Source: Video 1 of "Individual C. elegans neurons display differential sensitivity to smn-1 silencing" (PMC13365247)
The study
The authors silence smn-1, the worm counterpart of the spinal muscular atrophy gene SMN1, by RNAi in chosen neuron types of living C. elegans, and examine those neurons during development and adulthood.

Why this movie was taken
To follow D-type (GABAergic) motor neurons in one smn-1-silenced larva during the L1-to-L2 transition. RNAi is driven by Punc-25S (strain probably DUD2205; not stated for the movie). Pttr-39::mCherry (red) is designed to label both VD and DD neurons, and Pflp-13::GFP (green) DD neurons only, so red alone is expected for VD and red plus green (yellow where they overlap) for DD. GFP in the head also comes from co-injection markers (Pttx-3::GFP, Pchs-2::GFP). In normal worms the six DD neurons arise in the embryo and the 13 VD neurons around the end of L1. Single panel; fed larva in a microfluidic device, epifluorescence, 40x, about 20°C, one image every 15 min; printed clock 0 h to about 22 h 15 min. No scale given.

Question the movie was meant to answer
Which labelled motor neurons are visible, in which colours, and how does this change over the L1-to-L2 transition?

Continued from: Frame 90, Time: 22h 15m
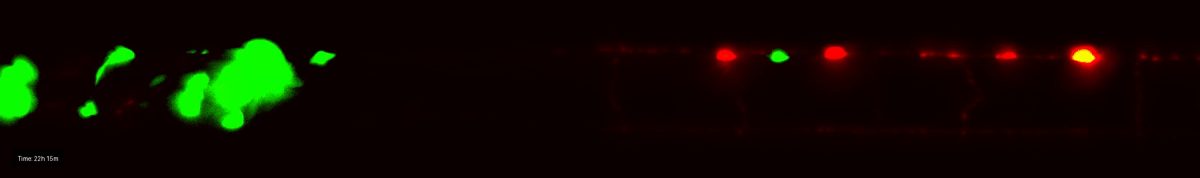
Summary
D-type motor neurons release GABA onto body-wall muscle so that one side relaxes while the other contracts. In this smn-1-silenced larva, one mid-body neuron, probably a DD, kept both reporters throughout. From 1 h, its ventral process, commissure and dorsal line were recognisable. A GFP-only neuron lay nearer the head, and a probable GFP-only DD1 lay behind the head mass.

mCherry-only candidates appeared from about 3 h (behind the double-labelled DD and ahead of the GFP-only neuron) and 4 h (behind the GFP-only neuron). All brightened steadily for hours; the first was compact by 5 h 45 min and the flanking pair between about 11 h and 15 h. The bead just ahead of the DD also brightened early, more than the beads ahead of it. They probably are young VD neurons accumulating mCherry. Additional cross-body strands, probably commissures, became visible one after another from about 7 h to 15 h, and the dorsal mCherry line roughly doubled in extent relative to cell spacing.

Posture changed cell spacing quickly and reversibly. Beneath this, distances from the possible DD1 to the GFP-only neuron, and from that neuron to the double-labelled DD, grew by roughly a third between the first and last hours. The second rose mainly after about 8 h and paused while the worm lay nearly still from 14 h 45 min to 17 h 30 min. That pause is probably lethargus before a moult. No degeneration was visible.

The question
The movie answers it partly. At 0 h, one cell is mCherry plus GFP (DD signature) and one clear cord neuron is GFP-only, with a likely second behind the head; there is no clear mCherry-only cell body. By 7 h, three mCherry-only spots are visible, one behind the double-labelled DD and one on each side of the GFP-only neuron, and a probable fourth is brightening just ahead of the DD. They are strong at 14 h 30 min. The flanking pair and the fourth persist to 22 h 15 min; the rear cell, last in view at 22 h, leaves by stretching.

The change is therefore gain of three or four mCherry-only cells, without visible gain or loss of DDs. Birth, which moult is seen, the full cord and the effect of silencing remain unresolved without divisions, stage markers or a control; the paper's other D-type movie is also of a smn-1-silenced larva.

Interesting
1. Two probable DDs never show evident mCherry, although neighbouring presumptive VDs do, and in other work Pttr-39 labels both classes (PMC4980115). The paper's second D-type movie likewise shows only one clearly double-labelled cord cell. This could reflect mosaic or weak Pttr-39 activity, or altered expression under RNAi. The absence is clear for the mid-cord cell; the cause is unknown. Compare control and RNAi animals carrying single-copy, integrated reporters.

2. Five cross-body strands match five mCherry bodies: the DD, three clear VD candidates and the strongest "bead". Each strand lies a similar distance ahead of one body, as expected for D-type neurons, which send one process headward before it forms a commissure (PMC8788504). This favours the bead being a VD cell and suggests normal local wiring. The order would fit VD3, DD2, VD4, VD5, DD3, VD6. I am moderately confident in the pairing, less so in the numbers, which assume that the anterior GFP body is DD1. A nuclear marker or NeuroPAL would test it.

3. mCherry appears in presumptive VD cell bodies hours before most additional commissures are discernible. This could reflect delayed outgrowth or slow filling of existing axons. I am sure of the visibility order but not the cause. Faster confocal imaging with a membrane marker, in control and smn-1 RNAi larvae, would separate these.

4. The nearly motionless interval coincides with a plateau in cell spacing, as in lethargus, when growth halts for about two hours (PMC9170734). If it is the L1 moult, these VDs switched on the reporter about 12 h before it; if the L2 moult, the L1-to-L2 transition came earlier. Bright-field imaging of cuticle and pharyngeal pumping would settle this.

